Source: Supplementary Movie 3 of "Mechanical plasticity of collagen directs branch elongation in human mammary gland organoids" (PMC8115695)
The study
The authors grow organoids from single primary human basal mammary epithelial cells, taken from breast reduction tissue, in floating collagen type I gels. They film how the organoids' branches grow and how cells and the surrounding collagen behave during that time.

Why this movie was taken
It is part of the basic description of cell behaviour in organoid branches, with no inhibitor mentioned for this movie. The cells express LifeAct-GFP, delivered by lentivirus, which labels filamentous actin (shown in grey; brighter means more signal). The collagen is not labelled in this movie, so the dark surroundings are gel. There is a single panel. Frames are 15 min apart and the printed clock runs from 0 to 435 min. Scale bar 100 µm. The age of the organoid is not stated for this movie, and no label marks which end of the structure is the branch tip.

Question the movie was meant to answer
How are the actin network and the outline of an organoid branch organised, and do they change over several hours in collagen?

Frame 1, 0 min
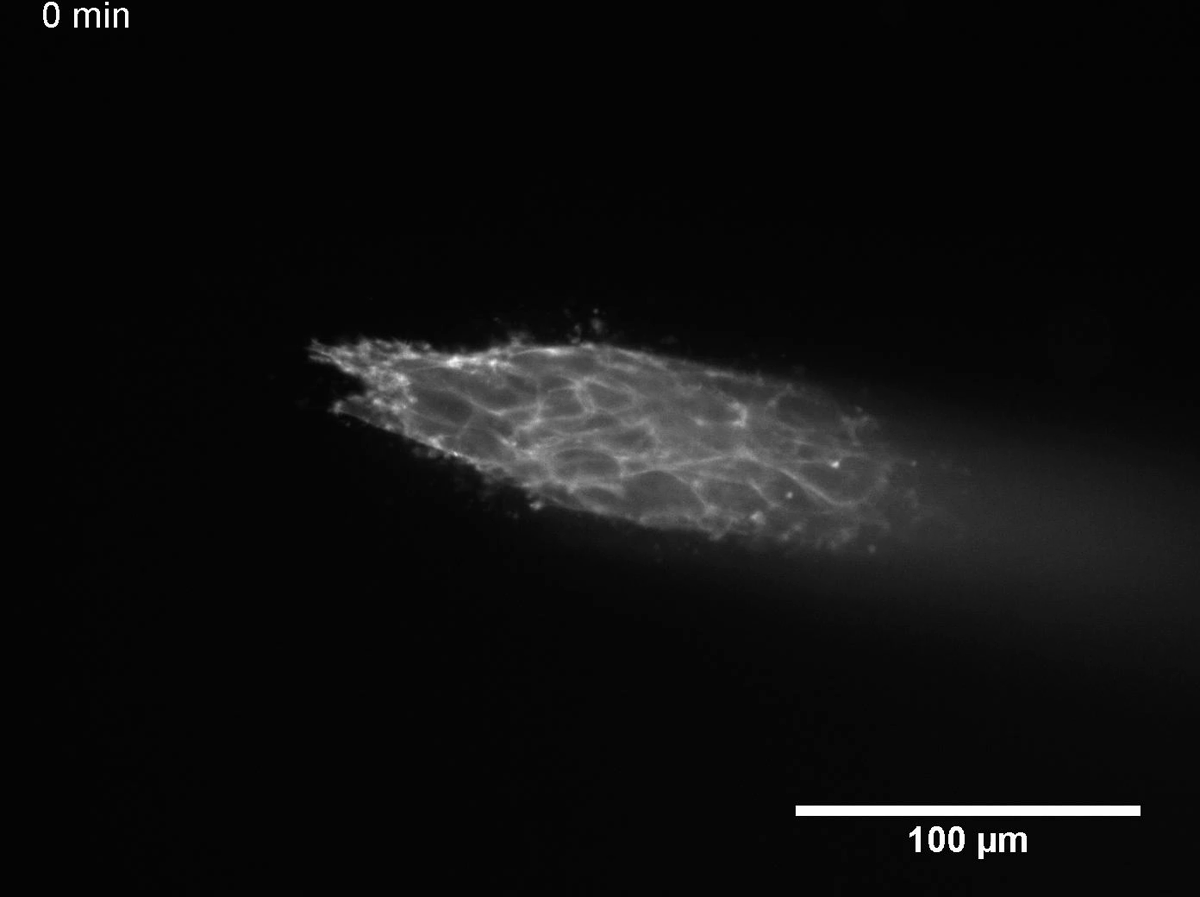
A multicellular epithelial branch, grown from one basal mammary cell, is lodged in collagen I, and LifeAct-GFP shows where its cells keep filamentous actin. In such cells, cortical actin under the membrane is coupled to neighbours through cadherin junctions and to the matrix through integrins, so myosin pulling on it can both hold the tissue together and tug on collagen. In other work, branches in these gels elongate as cells move and pull on fibres. The movie asks whether actin and outline stay fixed or are remodelled over hours.

At the start the branch is a cohesive, packed tissue: actin outlines cells of roughly 15–25 µm as a continuous mesh, many of them stretched along the branch axis, and no lumen is evident in this plane. Actin is denser along parts of the flanks, where cells meet the gel, and small actin-rich spikes and specks fringe the outline, probably protrusions probing collagen, although some could be shed fragments. The narrow end splits into two pointed, actin-rich extensions around a notch, suggesting leading cells gripping matrix, so I take it provisionally as the tip. The opposite end fades into haze, probably because the branch continues out of focus toward the organoid body. One frame cannot show movement or tension.

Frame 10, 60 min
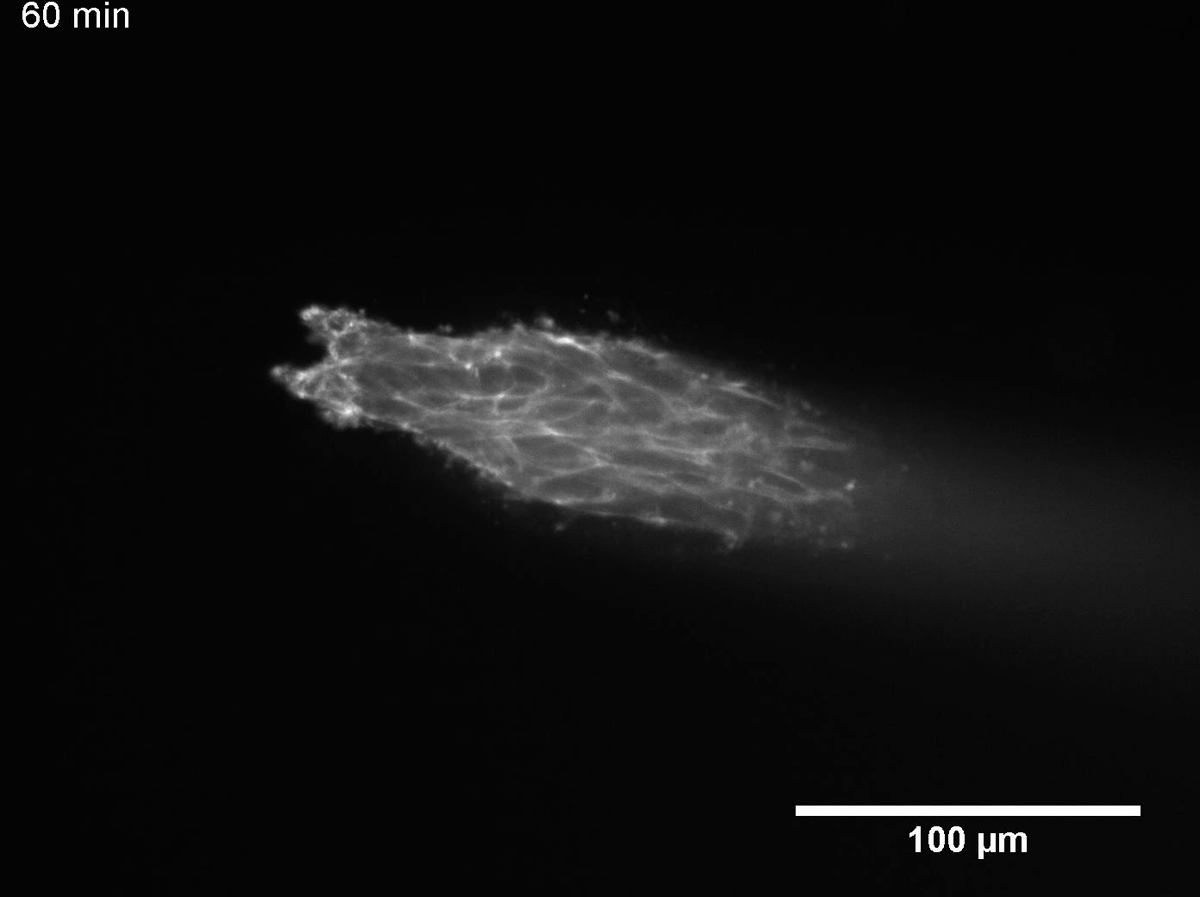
The cells at the forked end are extending it into the collagen unevenly, which supports calling it the tip. The lower prong advances at every step, by about 18 µm in the hour, while the upper one draws back slightly in the first half hour, then re-extends and ends with little net gain. The lead therefore passes between prongs. This probably reflects local cycles of actin assembly, integrin grip and myosin pull.

Both prongs change from thin spikes to broader, actin-rich clusters. A dense actin patch on the upper flank just behind the tip is strong at 30 min and dispersed by 60, so the cortex is remodelled within tens of minutes.

In the body, the rounded cell outlines give way to a narrower mesh running along the branch axis. Cells may be elongating or sliding past one another, but a small focus shift exposing another cell layer could look similar. For 45 min this mesh creeps tipward only slightly, so the early advance is mostly protrusion by the tip cells; between 45 and 60 min the body starts to move too, by 3–5 µm toward the tip. The branch stays cohesive, so junctions evidently hold while the tissue rearranges.

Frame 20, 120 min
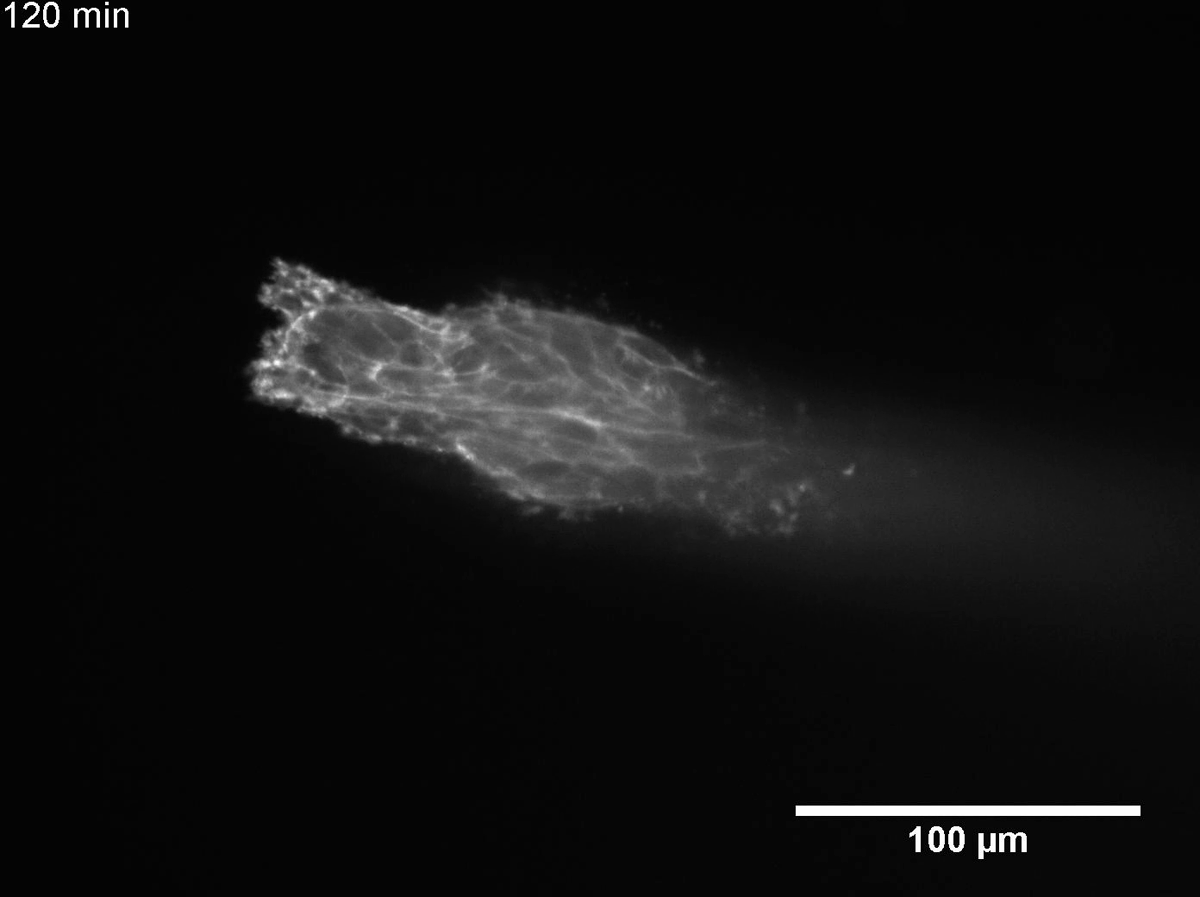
The whole visible branch is now moving tipward, not just its leading cells. The actin mesh behind the tip travels toward it by about 3–5 µm every 15 min, some 15–18 µm in the hour, while bright specks at the rear barely move. That difference means tissue is flowing forward relative to the rear, most simply by cells migrating together along the branch, as nuclei do in other human mammary organoid branches (PMC10903482).

At the tip, the two narrow prongs are becoming a broad, shared front. The upper prong extends forward and outward by roughly 15 µm. The lower one gains about 14 µm by 105 min, then gives back around half by 120, while the notch fills as tissue moves forward between them. Protrusion and withdrawal therefore coexist in the same tip, probably because neighbouring cells cycle their grip on collagen independently.

From about 90 min, actin strengthens at curved boundaries just behind the front, outlining rounded compartments separate from the spiky rim. These could be cells under cortical or junctional tension, though a new focal plane is possible, and the darker interior alone does not show a lumen. A waist separates the tip from the wider body, and sharp detail is lost at the rear.

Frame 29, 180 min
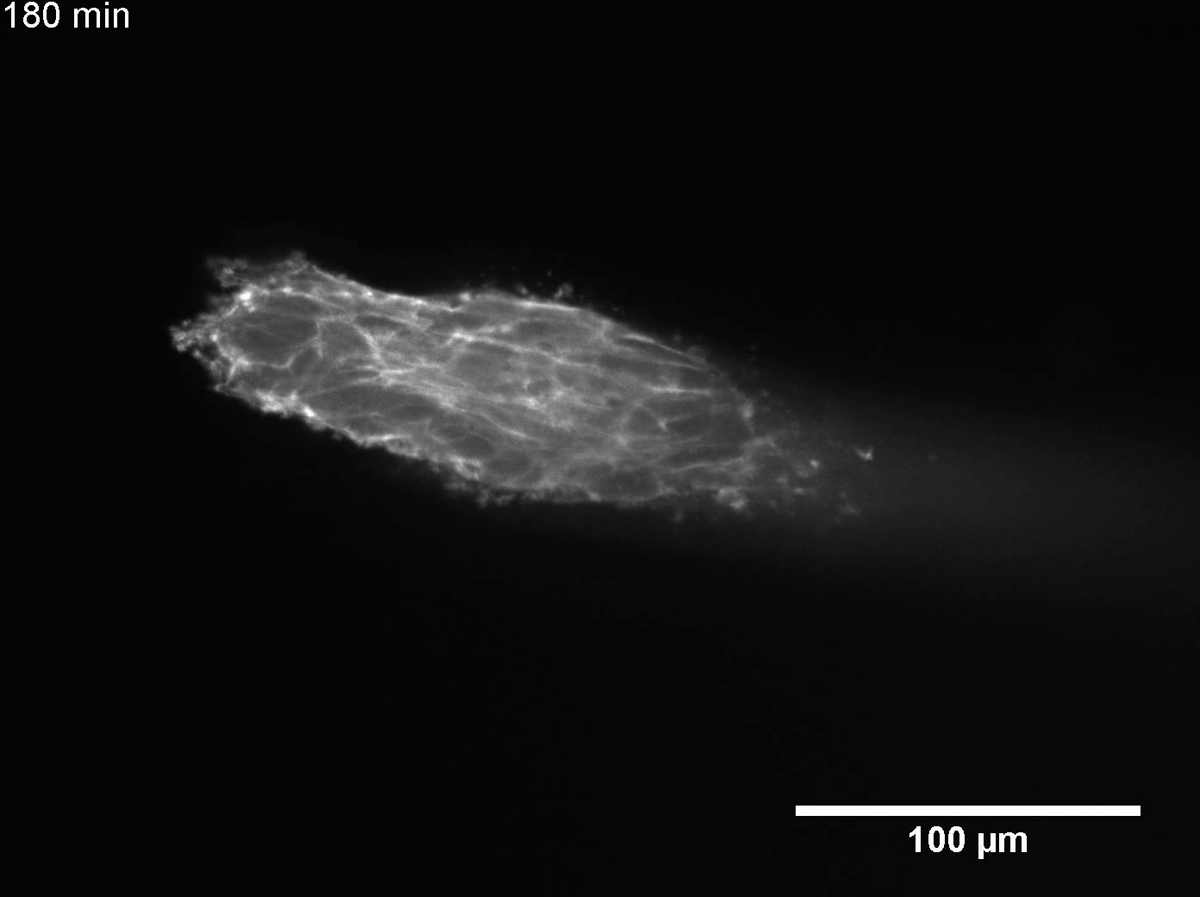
The tip cells drive the branch further into the collagen, now mainly between the old prongs. The leading edge gains about 22 µm, with more than half of that after 150 min. The upper prong advances until about 165 min and then stalls, while the middle of the front keeps going and takes the lead as a blunt point. A dense actin arc behind the rim at 135 min breaks into bright patches and then thins, so the front's actin is rebuilt within tens of minutes.

The body keeps feeding this advance: its actin mesh moves about 9–12 µm tipward by 165 min, probably as cells migrate along the branch, although individual paths cannot be followed. The waist becomes shallower, from about 10 to 7 µm, and its narrowest part widens, as expected if tissue is entering the neck. A transverse actin line across it at 135 min fades by 165, probably as junctions or cortical tension are reorganised. The dark compartment at the tip is now cell-sized (about 20–28 µm), which favours a cell over a lumen.

A rear speck drifts about 5 µm away from the tip, so the advance is not a shift of the whole branch. More rear cells come into focus at 180 min, which leaves mesh movement in the last step uncertain and prevents measuring true elongation.

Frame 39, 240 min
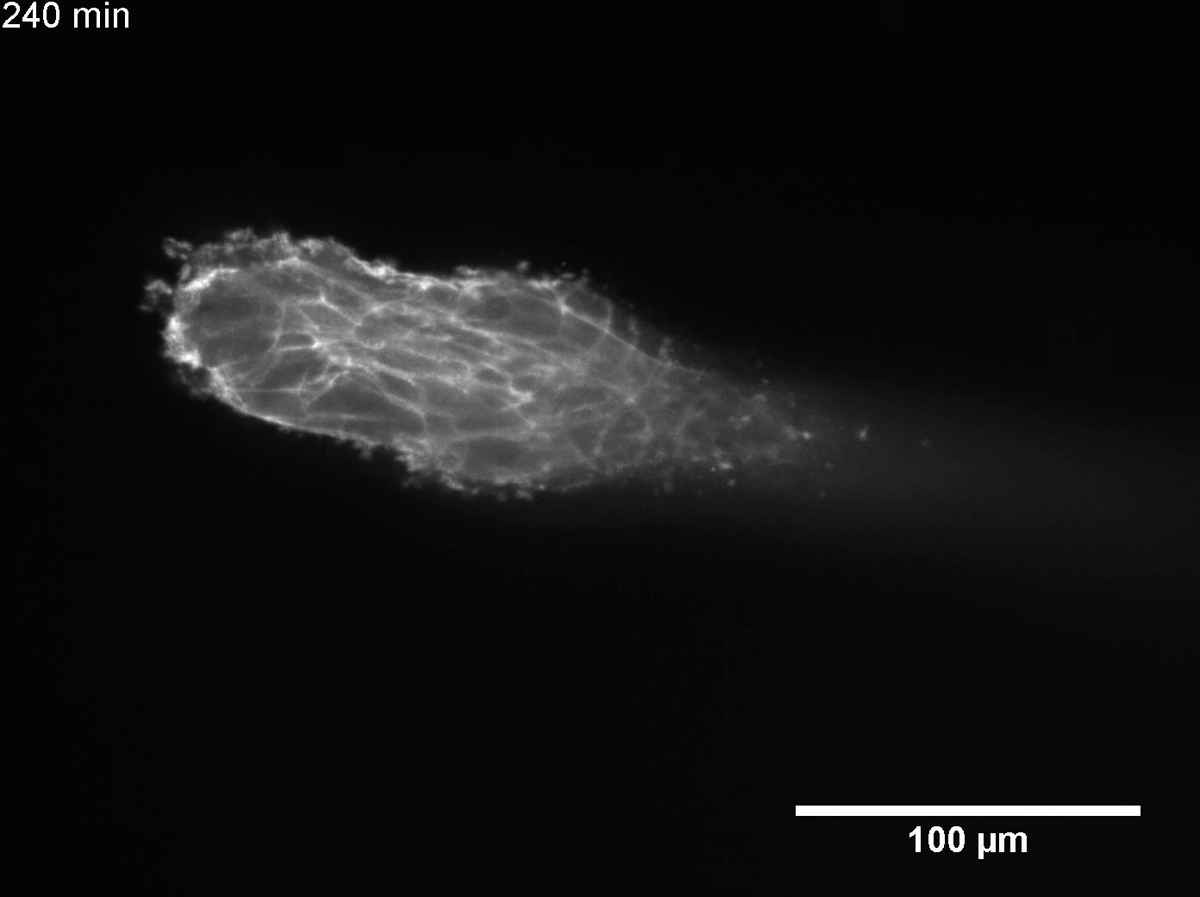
The tip cells slow their forward push and the front widens into a rounded head, while tissue behind keeps arriving. The body's actin mesh moves about 14–16 µm tipward, but the leading edge ends only about 7–10 µm ahead, and the head widens from roughly 48 to 57 µm. Cells are therefore probably piling into the tip faster than it can open the gel. In other branches of this kind, cells moving outward faster than the tip invades jam there and thicken it (PMC10903482). Knobby actin-rich protrusions still reach beyond the edge, and a thick actin band builds along the front from 210 min, perhaps as cortical tension rounds the crowded cells' shared edge.

Behind the head, a dip of about 6–7 µm persists in the upper flank. It does not travel forward with the mesh but ends up farther behind the advancing front, so cells seem to pass through a waist that stays in place. By 240 min, bright boundaries converge behind the large front compartments, which persist but change shape, suggesting cells pulling on shared junctions.

The rear tapers and blurs. A rear speck shifts sideways by about 6 µm along with both body flanks but hardly along the axis, so the branch also swings; tilt could mimic the rear narrowing. Neither explains the wider tip.

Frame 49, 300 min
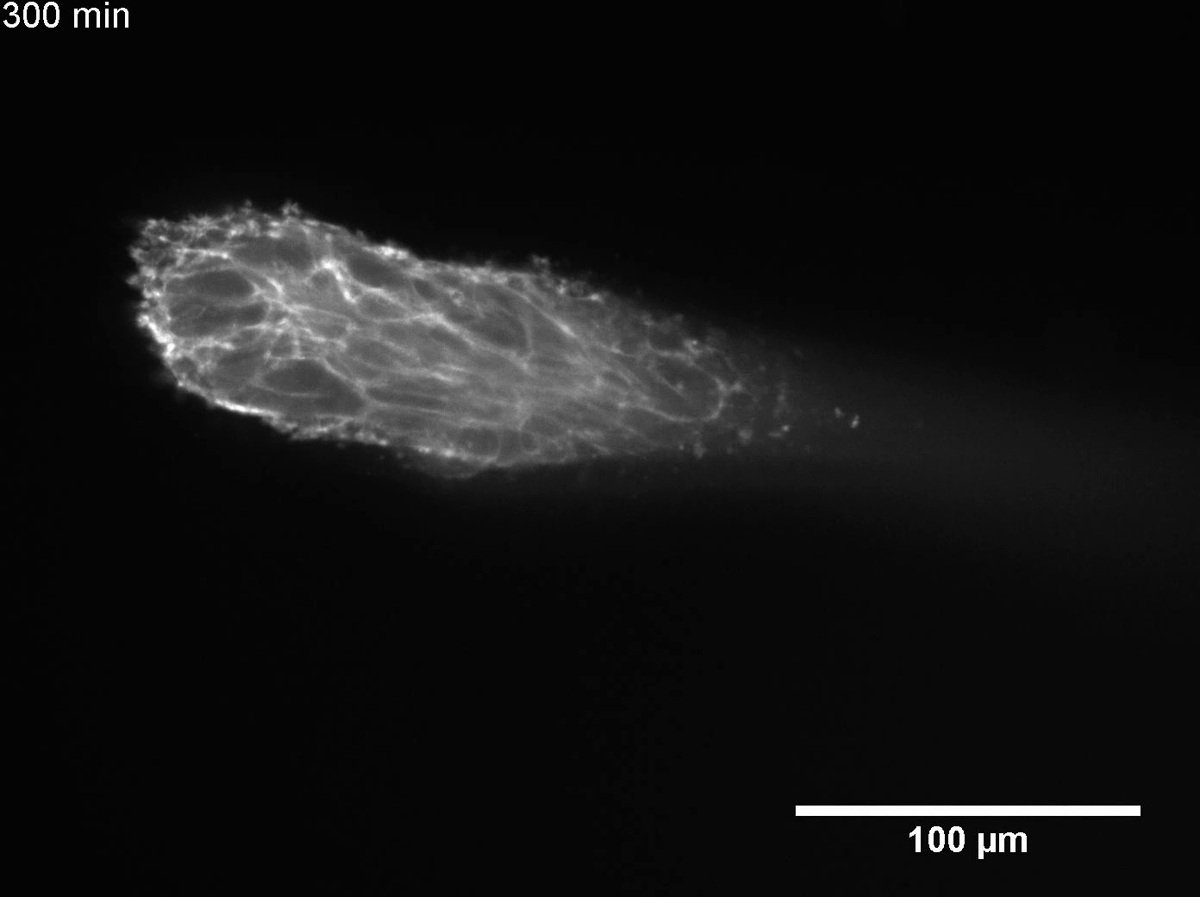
Tipward flow of the tissue is dying away while the tip cells hold a broad front. The body's actin mesh slows from about 2–2.5 µm per 15 min to 1–2, and gains 7–8 µm in the hour. The mesh inside the head moves less still, so cells behind continue to close up on it and the head thickens slightly. The leading edge ends about 7–9 µm ahead, nearly all of the early gain made before 270 min. It steps back by 1–2 µm at 285 min while the mesh behind still creeps forward, so that setback is probably a brief local withdrawal at the rim.

The upper flank's waist, lined by dense actin at 255 min, becomes shallower from 270 as that actin thins, and the outline smooths into a wedge. Local cortical contraction followed by relaxation would fit, as would cells packing into the neck.

At the front, the thick actin band breaks into patches, and the large compartment is partly subdivided by an actin line by 300 min. This is probably a junction between neighbouring cells, although new focus or division remains possible. The converging boundaries behind it persist, so this junctional hub outlasts the front's actin. Rearward, long axial lines and a curved cell boundary appear, partly through sharper focus.

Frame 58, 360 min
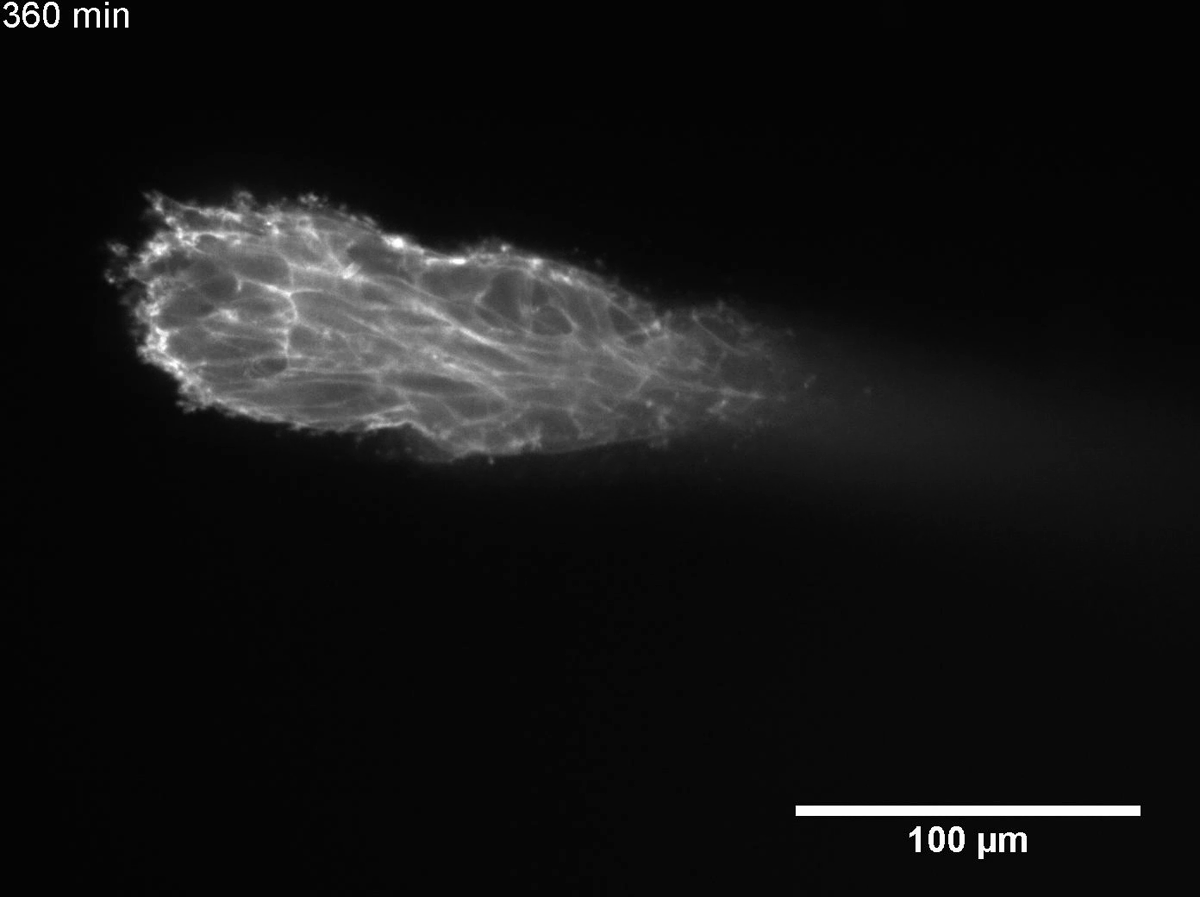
A cell just behind the tip rounds up and then loses its round shape within about half an hour, most likely entering mitosis while the branch stays intact. Its outline becomes curved by 330 min, and by 345 min it is almost circular, about 20–22 µm across, with a continuous actin cortex. A stiffened cortex is expected in mitosis; in cultured cells, mitotic integrins also grip matrix more weakly while attachment to neighbours strengthens (PMC10104879), which would keep such a cell in the tissue. A faint actin line crosses the circle, but the rim is not pinched, so it may belong to a cell above or below. By 360 min the circle is gone and smaller compartments lie there, bounded to the rear by a transverse actin line. They may include daughters, but without a DNA label or a furrow, division is inferred; transient rounding or movement out of focus remains possible.

The converging boundaries behind the front compartments are reorganised, so that junctional pattern is temporary. Tip cells extend new spikes, especially at the upper corner, but the main front makes no net advance, and after 315 min the mesh of the body stands still or slips back about 1 µm. Rear tissue still moves tipward by about 5 µm, so it is closing up on a halted head, as in a jam. The actin-lined upper waist deepens slightly from 345 min. The body flanks also shift sideways, so some of the outline change is swing.

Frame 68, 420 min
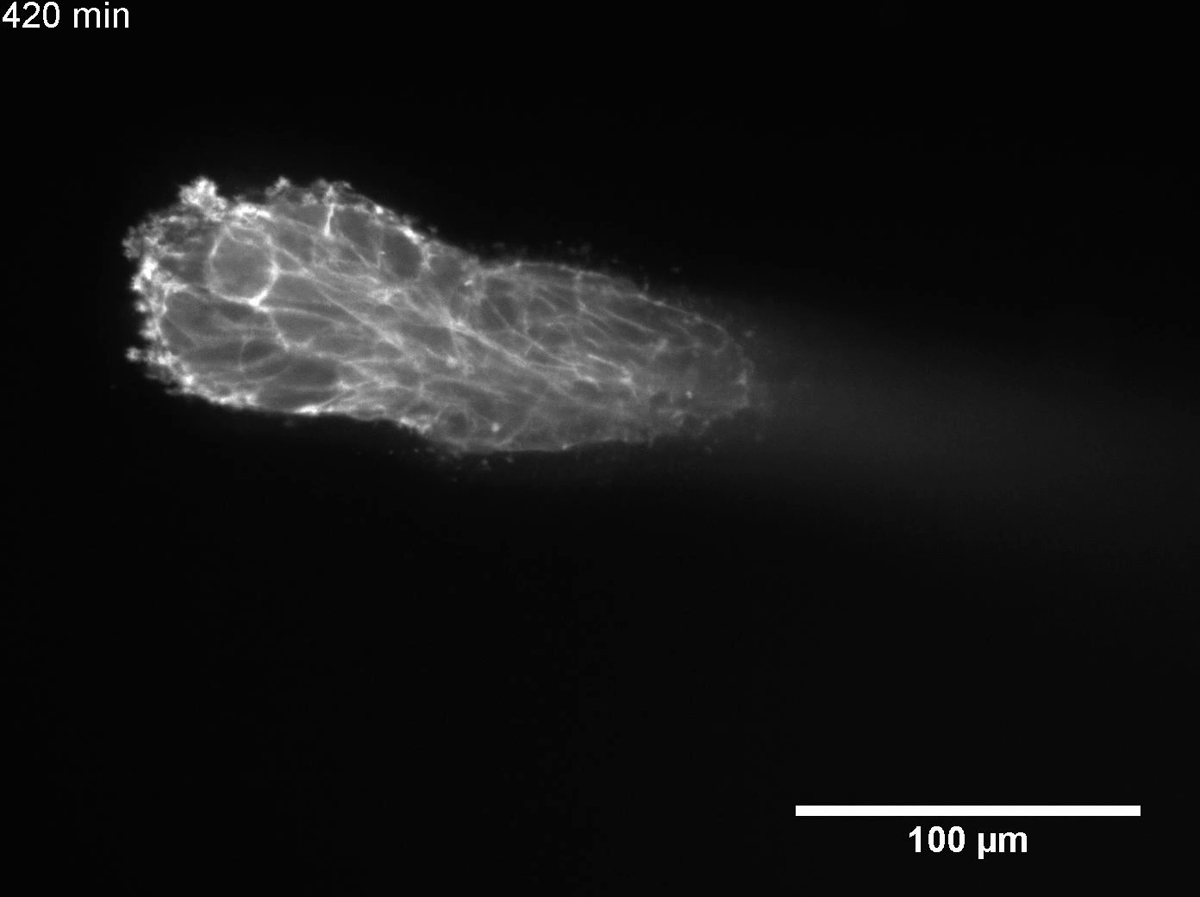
A second cell near the tip rounds up while its neighbours stay attached, probably entering mitosis. At 390 min an elongated compartment occupies its place. By 405 min a rounded outline about 21 µm across has appeared, and it persists at 420 with a more even cortex. Actin lines meet at its rim, especially at a bright node on the lower side, so it probably still bears junctional pull. It lies about 16 µm nearer the upper flank than the earlier rounded cell did, although the actin around them has shifted only 1–2 µm, so it is more likely a different cell than the first one returning to focus. A daughter rounding again so soon would be unusual. No furrow is visible.

The tip cells make no net advance. At the upper corner, the actin-rich spike stays extended until 405 min, then collapses into a dense clump about 6 µm back, probably because its grip on collagen failed or contraction won. The transverse actin line behind the tip fades by 375.

The body's actin mesh stays within 1–2 µm of where it was, slipping slightly rearward until about 390 and then tipward, while rear tissue moves some 7 µm toward it by 405. The rear therefore appears to be compacting against a stalled head, although tilt may add to its shortening. The upper waist smooths out by 390, then re-forms farther back by 420 as rounded compartments bulge the flank in front of it.

